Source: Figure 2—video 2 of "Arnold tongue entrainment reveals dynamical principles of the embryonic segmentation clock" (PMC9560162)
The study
The authors culture tailbud tissue (posterior presomitic mesoderm) from E10.5 mouse embryos as flat "2D-assays" in a microfluidic chip, give regular drug pulses, and use live reporters to ask how the clock that times segment formation responds.

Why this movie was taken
Most experiments use a Notch reporter; this one uses a Wnt-related readout. The tissue expresses Axin2-linker-Achilles, Axin2 fused to a fast-maturing YFP variant. Pulses come every 170 min, 30 min each: 2 µM DAPT, which targets Notch signalling, or DMSO as control (CTRL). Columns: CTRL samples A and B, then DAPT samples A, B and C. Top row brightfield; bottom row Axin2-Achilles intensity, dark purple (min) to pale yellow (max). Objects labelled PILLAR are chip posts that hold the sample. The centre of a 2D-assay corresponds to posterior tissue, the periphery is where segments form. Images were taken every 10 min; clock in hh:mm; scale bar 100 µm. A title card is also included.

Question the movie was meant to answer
How do the Axin2 signal and the tissue change over time, and does their timing differ between DAPT-pulsed and control samples?

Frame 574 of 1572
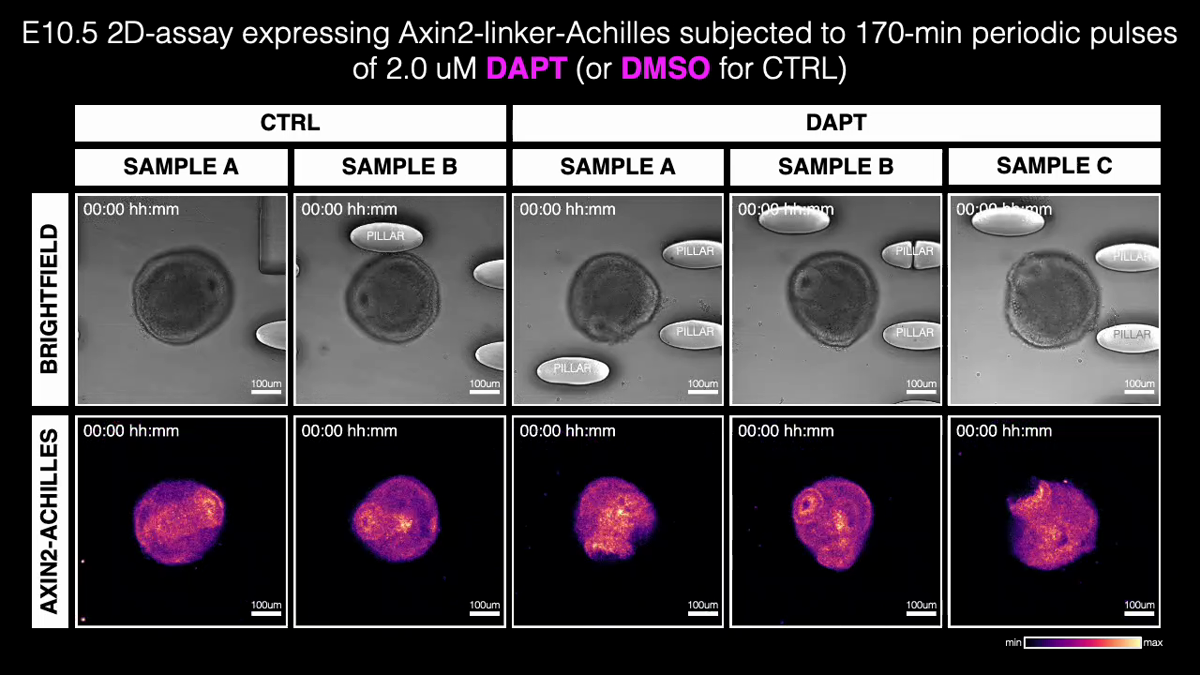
Each disc is a slice of mouse tailbud whose presomitic mesoderm cells each carry a molecular clock. In this tissue, Wnt/β-catenin signalling switches on Axin2, whose protein helps destroy β-catenin, so the pathway restrains itself. Other work shows that Axin2 cycles out of phase with Notch-clock genes such as Lfng, which run in 2-hour cycles in mouse (PMC2680047). Neighbouring cells synchronise largely through Notch, so activity sweeps from the posterior centre toward the periphery, where cells slow, stop cycling and form segments. DAPT blocks γ-secretase, the enzyme that releases Notch's active intracellular fragment. Pulsing it every 170 min asks whether a nudge to Notch also sets the timing of the Wnt-linked rhythm. Because Achilles is fused to Axin2, the signal reports protein level, and so lags transcription.

At 00:00 all five explants are compact discs, roughly 300 µm across, with no segment boundaries visible at their rims. Axin2 is already present throughout each, but patchily, with brighter interior regions rather than a clean ring or wave. Small pits in both controls and DAPT B lie within high-Axin2 domains, as a sharp ring in DAPT B, and are probably the lumen of neural tube or hindgut. DAPT C has a ragged, notched edge, perhaps from dissection. These differences precede any visible drug response, and one frame cannot reveal clock phase.

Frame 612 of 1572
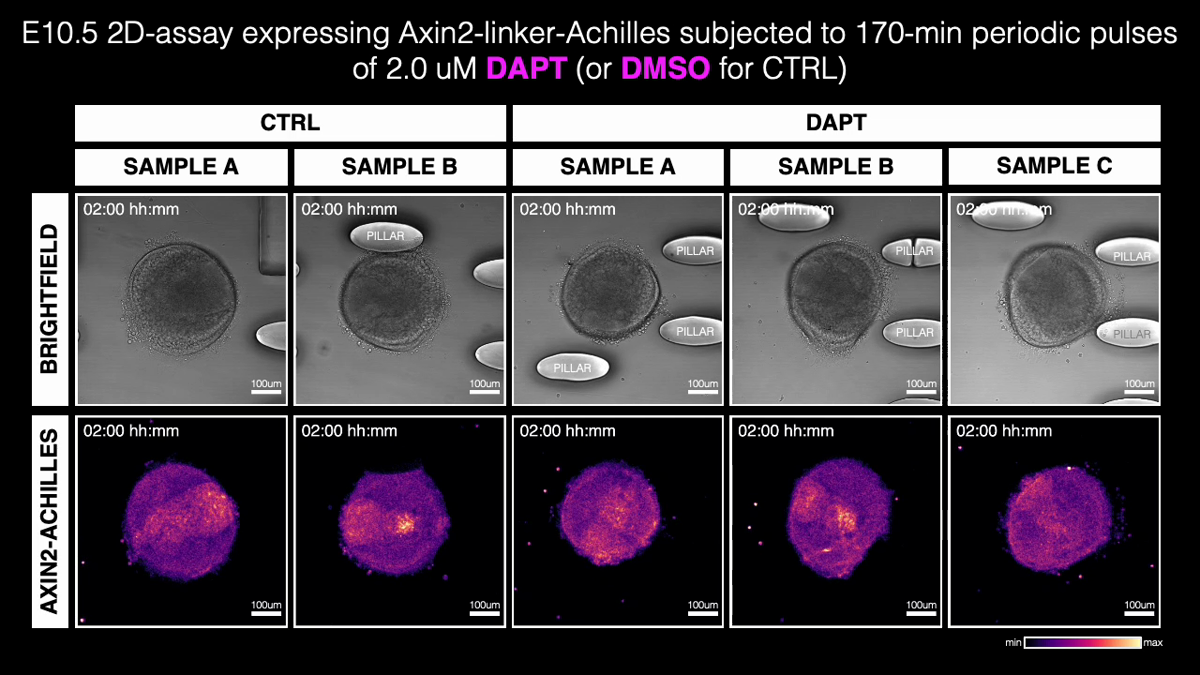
The explants are settling and spreading on the chip floor. Their cut edges loosen, and a fringe of granular single cells creeps past the dense rim, most clearly in both controls and DAPT B and C. Probably the cells gain matrix adhesion and crawl outward, flattening the tissue. The pits fade from view between about 00:40 and 01:20, consistent with lumens collapsing or flattening, and DAPT C rounds up as its notch fills in.

Axin2 first rises in all five explants, peaking near 00:30, then falls by a quarter to over a third by 02:00, while a band across control A and patches in control B and DAPT B stay high. Those persistent domains are probably axial tissue, such as neural tube or gut, that does not follow the mesoderm's rhythm. The rise and fall could be one Axin2 cycle shared by all the samples, but it could also be a common response to dissection and mounting, and thinning would dilute the signal during the fall. Because the controls share it, it is not evidence of a DAPT effect, and two hours show no complete cycle to compare.

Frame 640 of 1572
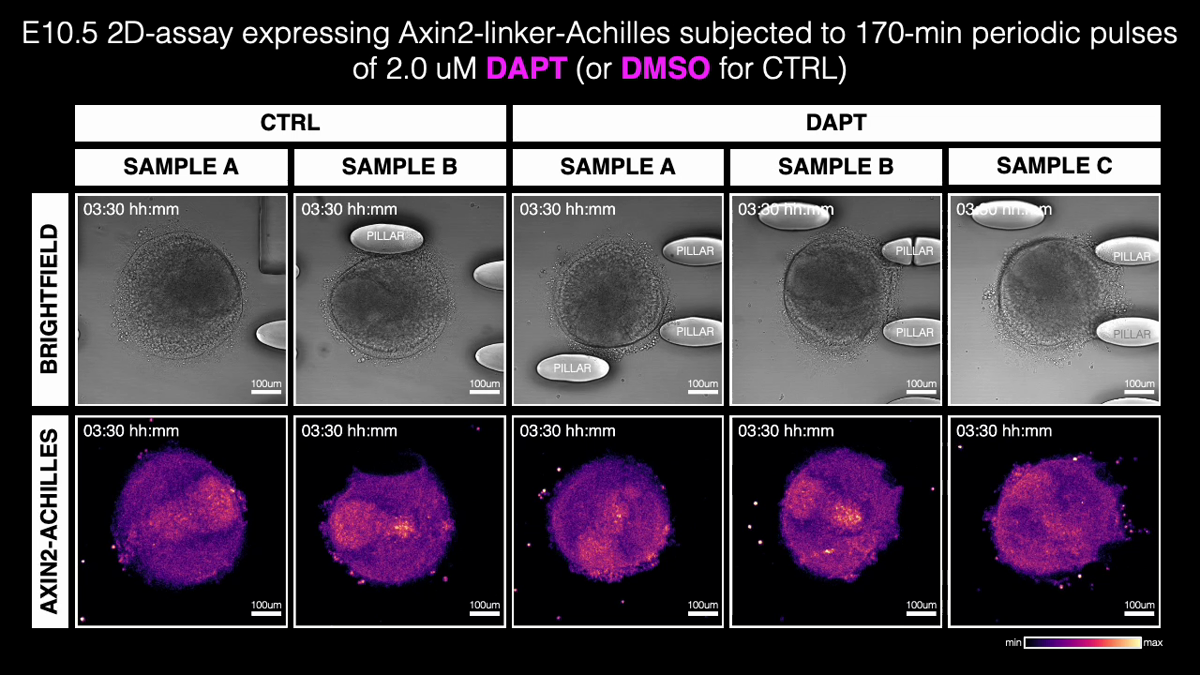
The explants keep spreading as mesoderm cells advance over the chip floor. The granular fringe widens in all five, the once-sharp rims soften, and control B presses around its pillar, leaving a concave edge with a thin strand of tissue along the post.

The panel outlines mark a pulse from about 02:20 to 02:50, with drug or DMSO going in on the same schedule. Mesodermal Axin2 has stopped its steep fall and shows only small swells, near 02:40–02:50 in DAPT A and C and 03:20 in control B, so the pulse brings no jump or drop peculiar to DAPT. This does not rule out a clock effect: in other mouse explants, hours of 100 µM DAPT strongly reduce Axin2 in the presomitic mesoderm (PMC2739441), but a 30-minute, 2 µM pulse is far milder, and the fusion protein must still be made or degraded.

The axial-looking domains stay above the surrounding mesoderm, though control A's band softens, while in DAPT A they stand out as separate patches. Their persistence supports a distinct tissue identity, and the modest dimming fits thinning. No complete cycle yet gives a timing comparison.

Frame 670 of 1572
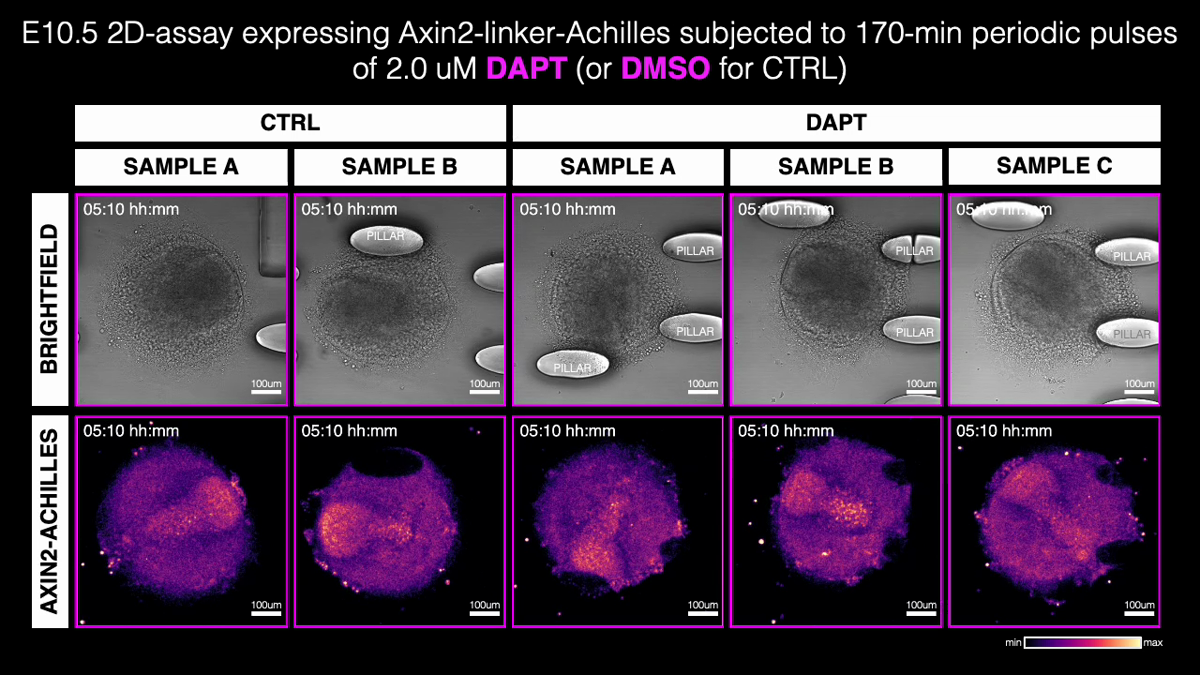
The mesoderm now goes through a shallow, tissue-wide Axin2 pulse, even as the explants keep spreading. Its level crests near 04:00–04:50 in the DAPT samples, 04:30 in control A and 05:00 in control B, and control A and DAPT A are already declining by 05:10. Thinning alone should only dilute the signal, so a rise followed by a fall suggests Axin2 synthesis first outpacing loss and then lagging it, as in a Wnt-linked cycle. The swing is only a few per cent, spread over most of the mesoderm rather than carried by a narrow front, and control B runs about half an hour behind control A, so samples differ in phase without any drug.

The axial-looking domains become better defined. Control B's rounded domain brightens, and the separate patches in DAPT A join into a bent band flanked by lower-Axin2 tissue. This fits a distinct tissue, probably neural or gut, that settles into the focal plane or sustains stronger Wnt activity than its surroundings.

The advancing margins mould around the posts, indenting DAPT A, B and C. The outlines return at 05:10, 170 minutes after the last pulse began, so the rise preceded this dose.

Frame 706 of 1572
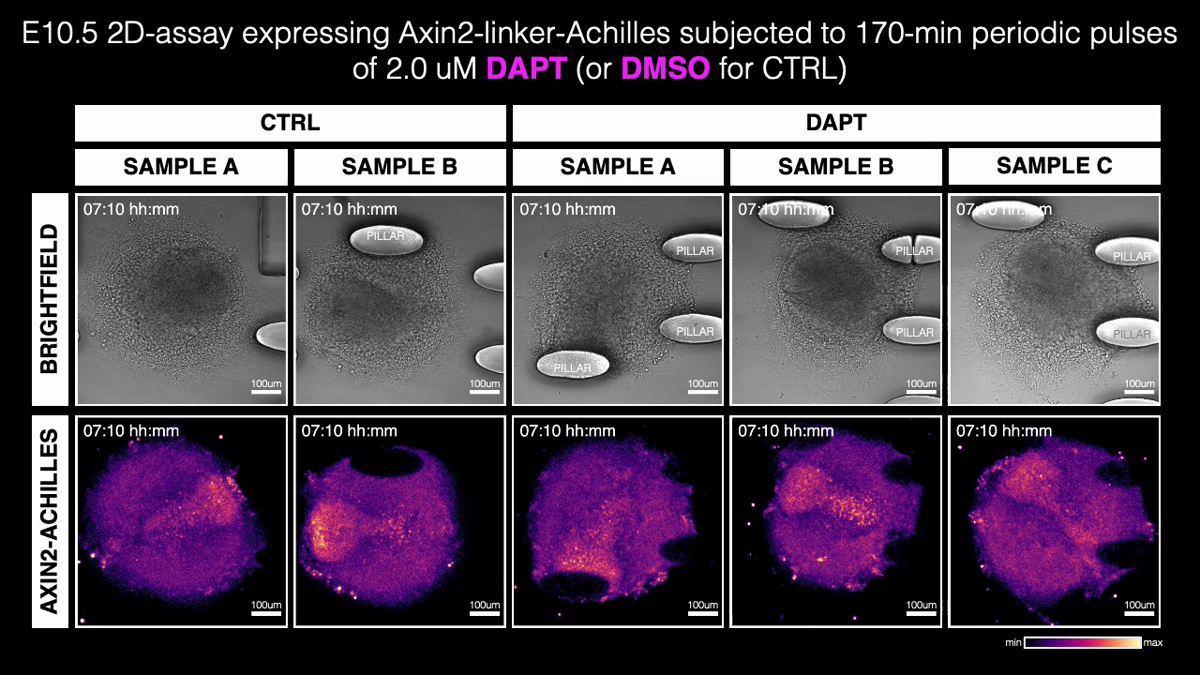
The mesoderm keeps cycling while spreading reshapes the explants. Mesodermal Axin2 is low near 05:20 in control A and DAPT A and C, crests near 06:00–06:30 in control A and all three DAPT samples, and falls again by 07:10. Control B runs the opposite way, lowest near 06:30 and high at 07:10. Crests about two hours apart in both groups fit a free-running clock, and the 05:10–05:40 pulse has not visibly separated DAPT from control. The swing is only a few per cent, so it is easily missed by eye.

The cells keep advancing and the dense cores thin and lose contrast. DAPT A moves farthest around an obstacle: its margin flows along both sides of the lower post until the tissue nearly encloses it. This suggests a cohesive sheet that adheres and crawls while its cells stay attached to one another.

The axial-looking domains diverge. Control B's rounded domain stays high, whereas DAPT A's bent band broadens and fades, leaving its strongest Axin2 against the post. Local spreading and compaction could explain DAPT A, so this is not convincing evidence for Notch inhibition, especially as DAPT B keeps both its domains.

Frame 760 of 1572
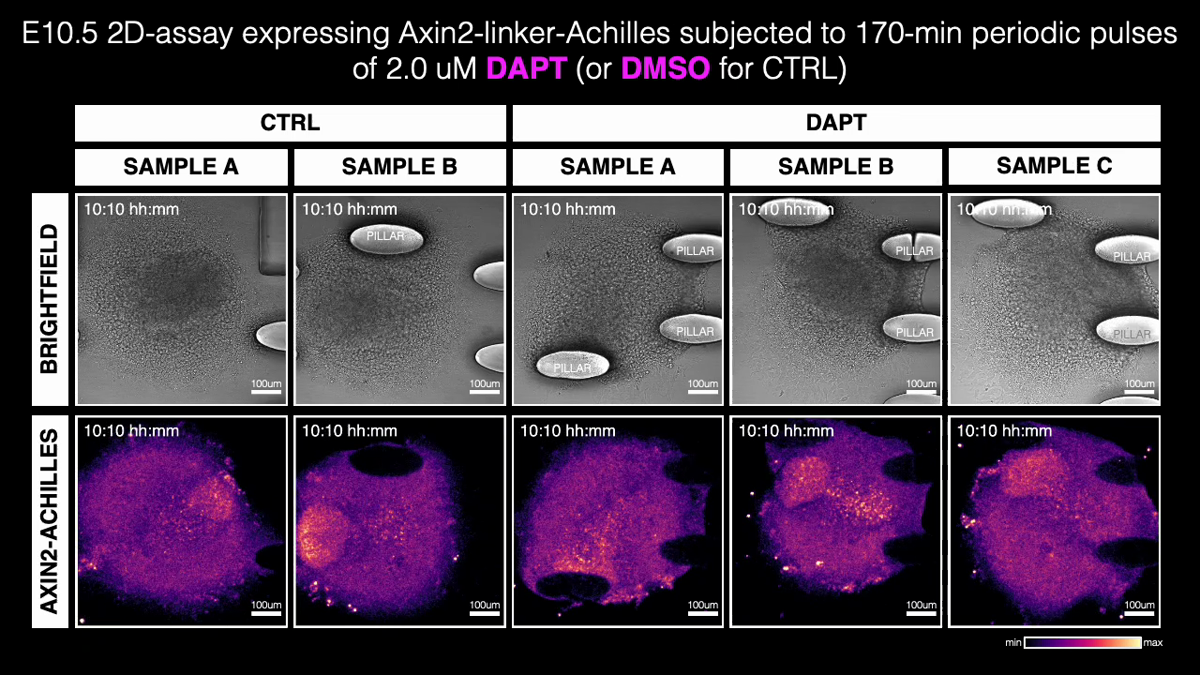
The mesoderm of both groups keeps an Axin2 rhythm of about two hours. Crests fall near 08:20 and 10:00 in control A and at 08:00–08:50 and again near 10:00 in DAPT A and B, while control B crests at 07:10 and 09:30, in between. The 08:00 pulse has not yet pulled the DAPT rhythm away from that of control A. The compact high-Axin2 domains do not follow the beat in the same fields, which argues against flickering illumination and for a different tissue identity.

The explants also seem to be sorting into distinct tissues as they flatten. In both controls and in DAPT B and C, a compact, rounded high-Axin2 domain near one margin becomes more sharply bounded from the mesoderm. The bridge running inward from it in the controls thins into scattered bright specks. Cohesive, probably epithelial tissue such as neural tube or gut would hold together like this while looser mesoderm spreads. The central specks, densest in DAPT B, may be individual high-Axin2 cells, but dying, autofluorescent cells could look the same. DAPT A keeps only a speckled band leading to its post. Since this separation occurs with and without DAPT, it probably does not depend on Notch inhibition. No segment boundaries are evident.

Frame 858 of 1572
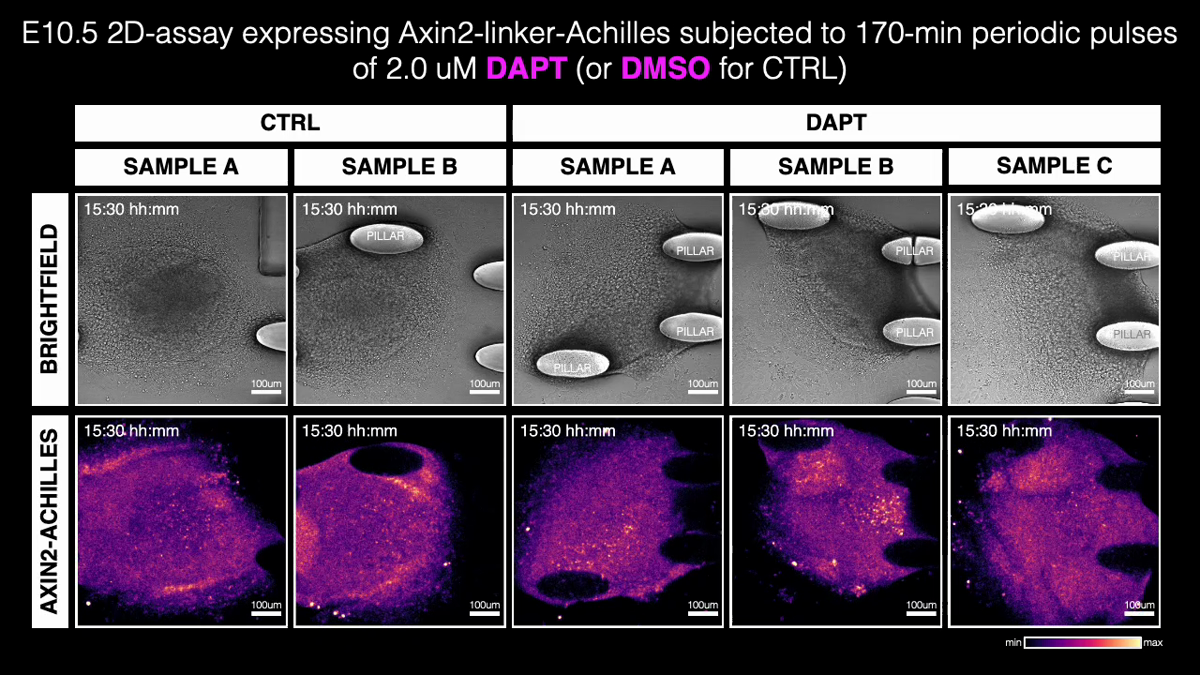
The mesoderm's shallow Axin2 rhythm now ends in sharp bands near the periphery, probably where the Wnt-linked wave slows and stops as segments form. In DAPT C, Axin2 rises diffusely across the field near 12:40–13:00, narrows into a band just inside the fringe by 13:20–14:20 and is nearly gone at 15:20; DAPT B forms its band at 13:40–14:20. Control A carries a faint rim stripe at 12:20–13:20, then a strong one from 14:20, and control B's arc gathers from about 15:00. Because DAPT C's band fades while the tissue remains, a fixed thickening is unlikely to explain it.

The groups do not simply differ by a delay. The controls still crest about every two hours, control A at 12:00 and 14:00 and control B at 11:00, 13:00 and 15:10. The DAPT intervals begin to lengthen: DAPT C goes from 10:30 to 13:00 and DAPT B crests clearly only at 13:50, both near the 13:40 pulse, although DAPT A still crests at 12:10 and 13:50. DAPT C's rise began before that pulse, so earlier doses are the likelier cause.

Curved furrows appear in DAPT B and later both controls, possibly early segment boundaries. The rounded high-Axin2 domains persist, except in control A, where the domain breaks up.

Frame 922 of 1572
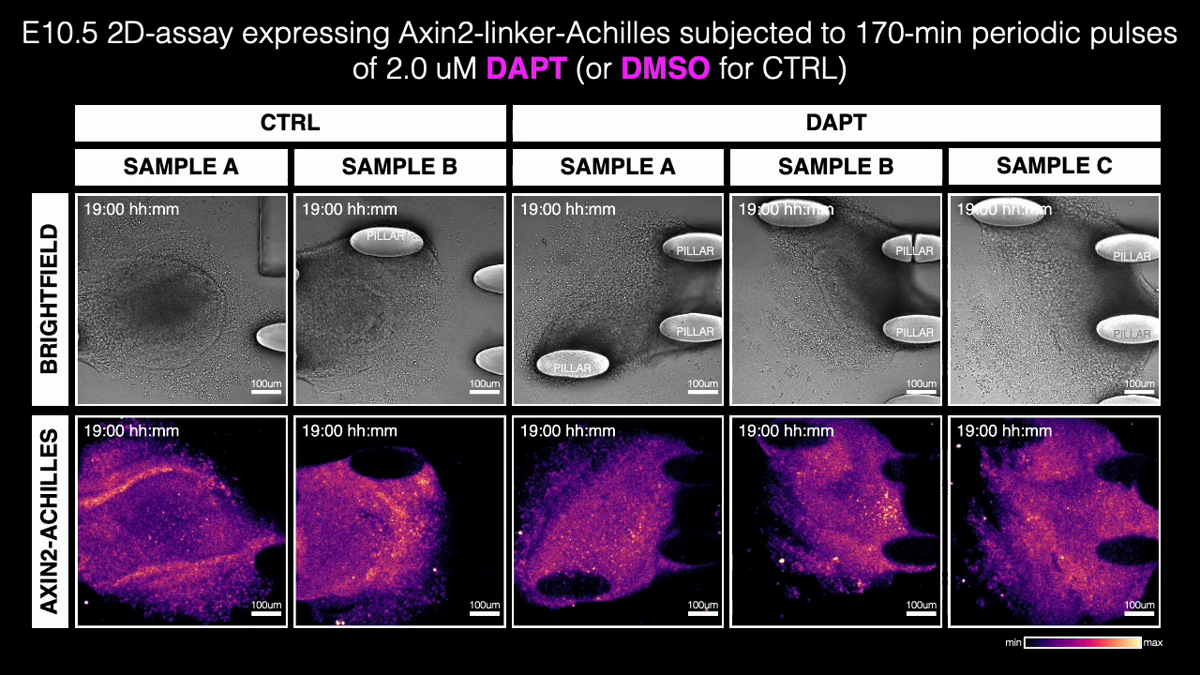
The two groups now run at different tempos. DAPT A, B and C crest together at 16:20–16:40, close to the 16:30 pulse and about 2.7–3.3 hours after their previous crests, then fall through 17:10–18:00. The controls keep a cycle of about two hours: control A crests at 15:50 and 17:50, and control B, out of step with it, near 17:10. A rhythm slowed toward the 170-min pulse interval is what entrainment predicts, though few cycles cannot prove it.

The peripheral bands tell the same story. DAPT C's next band builds from 15:40, before the dose, is strong at 16:20–17:20, has mostly faded by 18:20, and a diffuse rise farther inward is under way at 19:00; DAPT B peaks at 16:40–17:20. Control A's arcs are a succession, each lasting about two hours and replaced by another roughly 40 µm nearer the core, near 16:20 and again after 18:00. In DAPT C the new band lies some 85 µm inward of the last. Longer cycles would be expected to lay down wider segments, although tissue retraction could add to this.

Curved furrows now ring the dense core in control A and nest in control B, while DAPT B also keeps furrows. Segment boundaries are therefore probably forming despite the Notch pulses. Control B's rounded domain has largely slid out of the field with its tissue, so its loss from view says nothing about its Axin2.

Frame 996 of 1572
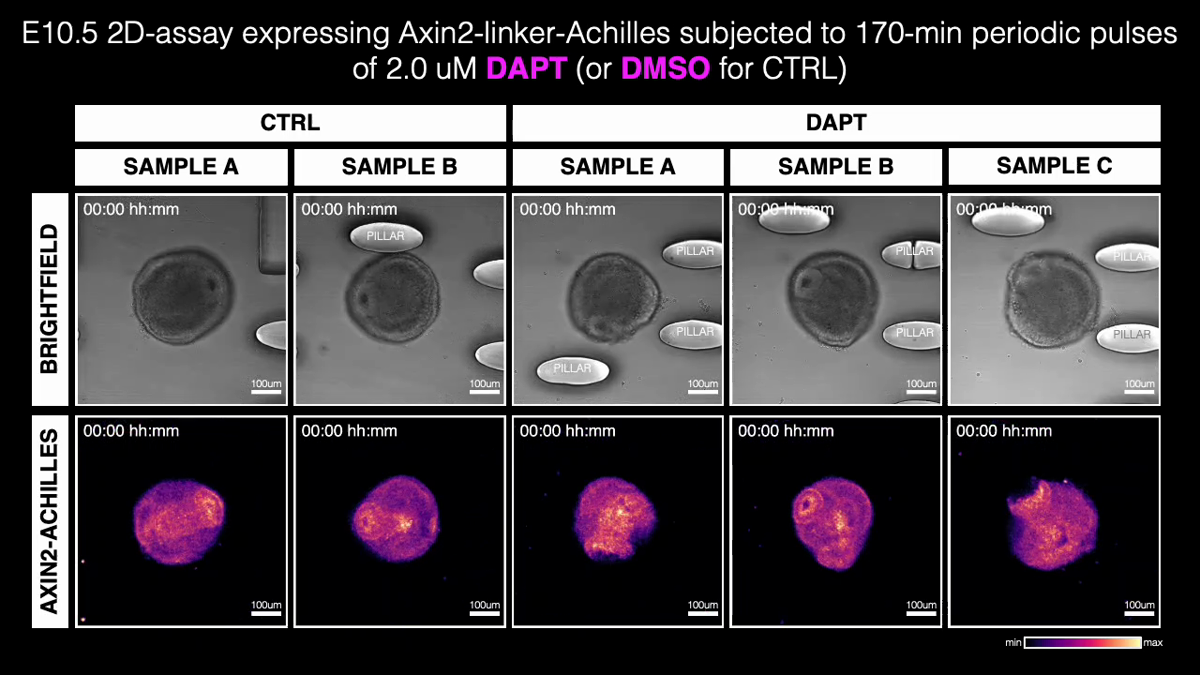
The DAPT mesoderm completes another slow Axin2 cycle before the clock returns to 00:00, where the replay shows the original compact explants rather than any tissue recovery. DAPT A crests at 19:40 and 22:30, DAPT B at 19:50, and DAPT C at 19:00 and 21:50, all within about half an hour of the pulses that begin at 19:20 and 22:10. DAPT C's band is already rising at 19:00, before the dose, is sharp at 19:40–20:20 and has dispersed by 21:40. DAPT A gains a clear streak along its margin at 19:40–20:40, so it plainly joins the pattern. A rise that starts before the pulse cannot be a reaction to it, which supports a rhythm locked by earlier pulses.

The controls keep their own timing. Control A's arcs at 19:00 are replaced by new ones farther inward: its lower arc fades after 20:30, while the upper one is renewed nearer the core at about 20:30–22:00. Control B's band widens and moves toward its core. Their tissue-wide two-hour rhythm becomes hard to follow after about 20:00, probably because little unsegmented mesoderm is left. This favours Notch pulses setting Axin2 timing, although two controls and few cycles cannot prove entrainment.

